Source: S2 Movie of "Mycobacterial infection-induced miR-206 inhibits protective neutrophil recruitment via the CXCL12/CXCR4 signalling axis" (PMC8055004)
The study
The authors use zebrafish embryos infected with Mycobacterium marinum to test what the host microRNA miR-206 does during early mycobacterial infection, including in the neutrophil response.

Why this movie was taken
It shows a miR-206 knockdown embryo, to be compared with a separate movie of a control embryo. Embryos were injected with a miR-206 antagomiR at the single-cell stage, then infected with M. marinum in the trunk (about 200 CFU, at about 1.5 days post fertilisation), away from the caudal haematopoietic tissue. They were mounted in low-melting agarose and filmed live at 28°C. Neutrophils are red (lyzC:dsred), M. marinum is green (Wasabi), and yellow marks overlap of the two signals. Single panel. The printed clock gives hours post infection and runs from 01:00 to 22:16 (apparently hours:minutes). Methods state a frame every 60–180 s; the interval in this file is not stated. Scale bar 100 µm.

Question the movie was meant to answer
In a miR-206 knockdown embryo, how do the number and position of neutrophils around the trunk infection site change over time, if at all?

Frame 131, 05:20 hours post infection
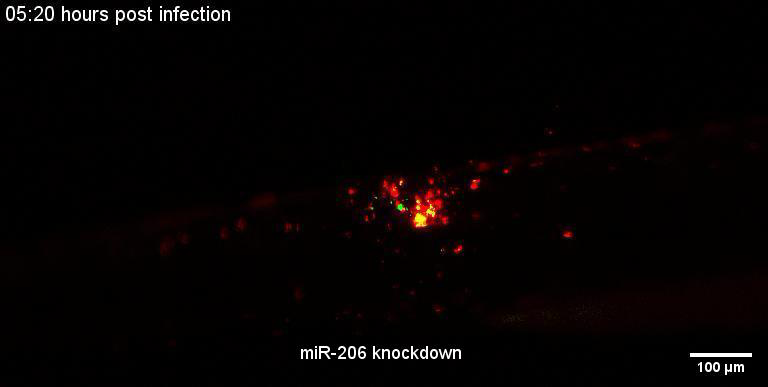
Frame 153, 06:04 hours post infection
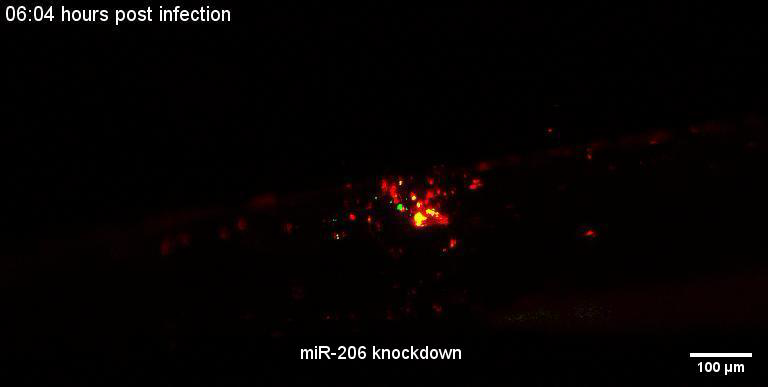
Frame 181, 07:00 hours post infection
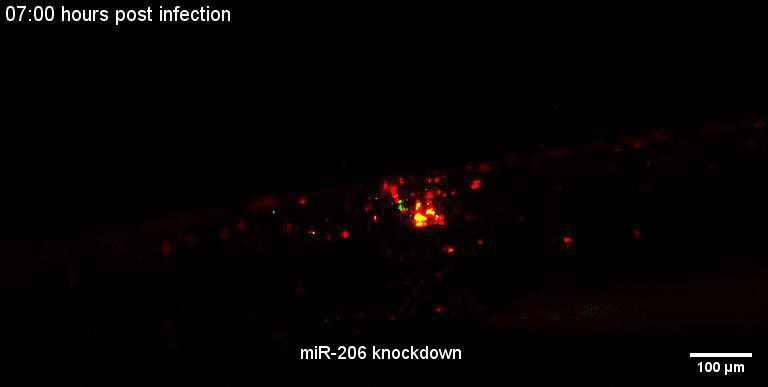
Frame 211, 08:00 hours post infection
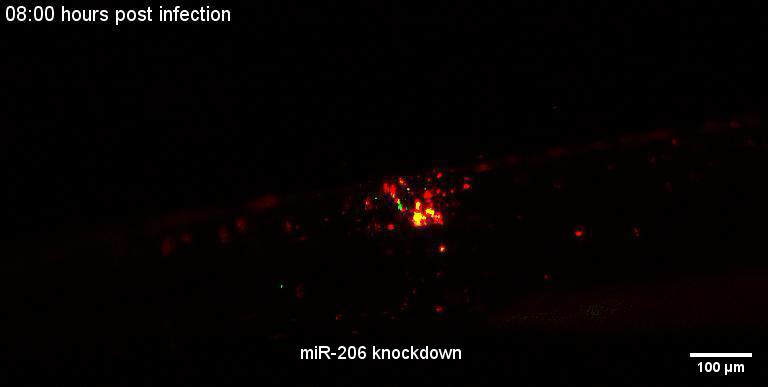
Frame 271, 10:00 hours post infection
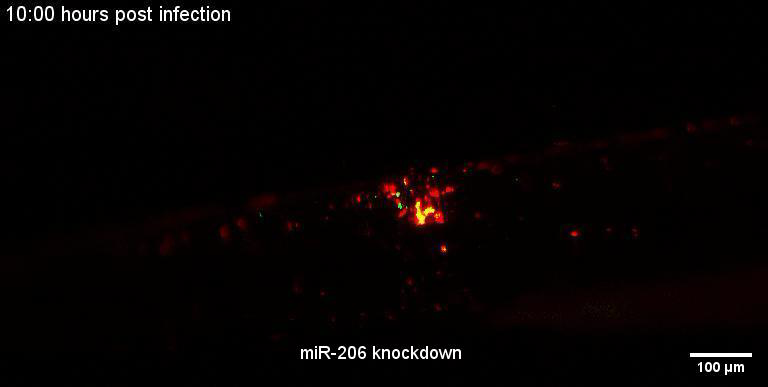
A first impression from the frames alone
Core thins, then refills while its bacterial signal rises: possible second neutrophil phase. Seen and previously measured in the notes: core lyzC:dsred dips toward about 9 h and returns to its starting level by about 22 h. Wasabi in the core rises by about half between 10:00 and 18:36. Late frames show nearly the whole core overlap-positive with a neutrophil-rich rim. Inference: an early wound-plus-microbe response may give way to a second phase sustained by growing or arriving bacteria, or by dying bacteria-laden cells that attract more neutrophils. If the whole Wasabi rise were growth, the doubling time would be about 15 h, so growth is plausible but not shown. Repacking and movement in depth could mimic both curves.

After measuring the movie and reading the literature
Infected neutrophil clump dims, then brightens; cause unresolved
In one infected fish embryo the red neutrophil clump over the injected bacteria dims for about nine hours and then regains its signal, mostly in pixels where bacterial green also spreads and with few visible arrivals, so a second wave of neutrophils is not shown, though it is not excluded.

The tests that would settle this claim could not be run: depth-integrated signal, photoconversion of core neutrophils, PBS or killed-bacteria injections, and more than one infected knockdown embryo. What follows concerns one film.

At its start a dense mass of neutrophils already sits over the injected mycobacteria. The first reader saw this core thin by about 9 h, regain its red signal by about 22 h and gain bacterial signal, and suggested a second neutrophil phase. The curves are there. Tracked core red falls from 212k to 171k and returns to 218k; green rises from 55k at 9 h to 88k by 18 h and 100k at the end. Only 45% of red core pixels are overlap-positive at the end, so 'nearly the whole core' is overstated.

I split core red by whether bacteria share the pixel. Bacteria-free red drops from 170k to 124k in nine hours and regains at most about 18% of that loss. Nearly all the late gain is in bacteria-positive pixels, 47k to 97k, at 4 of 4 thresholds. This is not decisive: newcomers could replace red pixels that turn yellow, and cells above saturated pixels are invisible.

Few recruits are seen. Of 11 new red objects counted beside the core, 8 come before 5 h and 2 after 9 h. The counter is insensitive, however, and missed activity the kymograph shows at 5-7 h. By eye, one cell meets the core near 10.5 h, an infected fragment leaves and rejoins between about 14.7 and 17.5 h, and a small cell passes near 18 h. Against a closed clump, red area and turnover around the core partly recover after 17 h.

Brightening without extra cells is possible but poorly supported: 1 of 6 reference objects followed does so, a lone cell gaining about 40%. The green rise comes partly in reversible steps as the clump changes shape, and its last part accompanies a slide of the embryo, so growth is not shown.

The one control film lacks a smooth red dip and return, but its core green does dip and return. In the paper, Fig 3C has a shallow knockdown dip, while Figs 5B, 5E and 6B rise through that window. Fig 4C shows bacterial area falling from 5 to 15 h, opposite to this embryo.

Seen: the curves, the overlap split, few visible arrivals. Inferred, about 55% likely: early loss of bacteria-free neutrophil signal, then a retained infected clump that repacks and spreads. A second recruitment phase stays at about 15%.

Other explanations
1. Second recruitment phase (about 0.15). For: red returns; one cell meets the core near 10.5 h; ring red area and turnover partly recover after 17 h. Against: 2 of 11 counted new objects after 9 h; green-negative red regains at most about 18% of its loss. Cells that load bacteria at once, or arrive along the depth axis, are not excluded.
2. Bacterial growth in retained cells (about 0.3 as a contributor, about 0.15 as the main cause of the green rise). For: sustained 60% rise; ring green also goes from about 50-60 to 86 px before falling to 71, so it is not only gathering of visible bacteria. Against: steps that reverse, the slide-linked final rise, saturation, no z-stack, and a falling six-focus mean in Fig 4C. The 15 h doubling time carries no weight.
3. Focus or tilt as the main cause (about 0.15). For: green steps, the late slide, one brightening cell. Against: 5 of 6 reference red objects do not brighten.
4. Wasabi leaking into red as main cause (about 0.1). Green-only bacteria of 230-255 mostly show red of 50-108, so some leak or blur is possible. Subtracting 20, 30 or 50% of green leaves a return in 3 of 3 cases, but weaker (at 50%: 143k -> 167k against 182k at the start).
5. Codec or display creating the whole curve (<0.05): trend holds at three radii and four thresholds.

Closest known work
Nearest opened: PMC8055004 (source). Same experiment; its averages include one shallow dip and return in neutrophil area and a fall and partial return in overlap. Left as new: only the core-level split by bacterial overlap, and a bacterial rise opposite to the cohort mean, in one embryo.
PMC5091842 (opened by passage): M. abscessus in zebrafish; massive neutrophil influx into muscle from 10-20 min; neutrophil number scales linearly with granuloma volume. Differs: species, and no hour-scale dip and return in the passages read.
PMC5529371 (opened by passage): neutrophils in M. marinum infection; frequency unchanged from 2 to 5 dpi with or without caspase b. Differs: no hour-scale site imaging in the passages read.
PMC4509513, PMC12893048 (abstracts only): dying infected macrophages and granuloma enlargement; another cell type.
PMC4073276, PMC8298094 (abstracts only): sustained inflammation around notochord E. coli, and zebrafish neutrophil swarms.
PMC3638950 could not be opened.

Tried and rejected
Fixed box: replaced by tracking because the embryo slides about 9 px after 20.5 h. Connected-component area: jumps when cells touch. One global brightening: 5 of 6 reference red objects do not brighten. Bleed-through as sole cause: not sufficient at 20-50% subtraction. Overlap fraction within 70 px: 93-99% throughout in this clipped file, far from Fig 4F's 34-63%, so not comparable with the paper. Control dorsal mask (638 -> 3,109 px red): may admit haematopoietic-tissue neutrophils, not used. Wound movies: not a PBS control. The knockdown wound crop rises 821 -> about 2,170, falls to about 1,510 and ends near 1,740 px, so some undulation occurs without infection; the control wound crop is nearly empty early and unreliable. Doubling time: not meaningful with clipping and no depth.

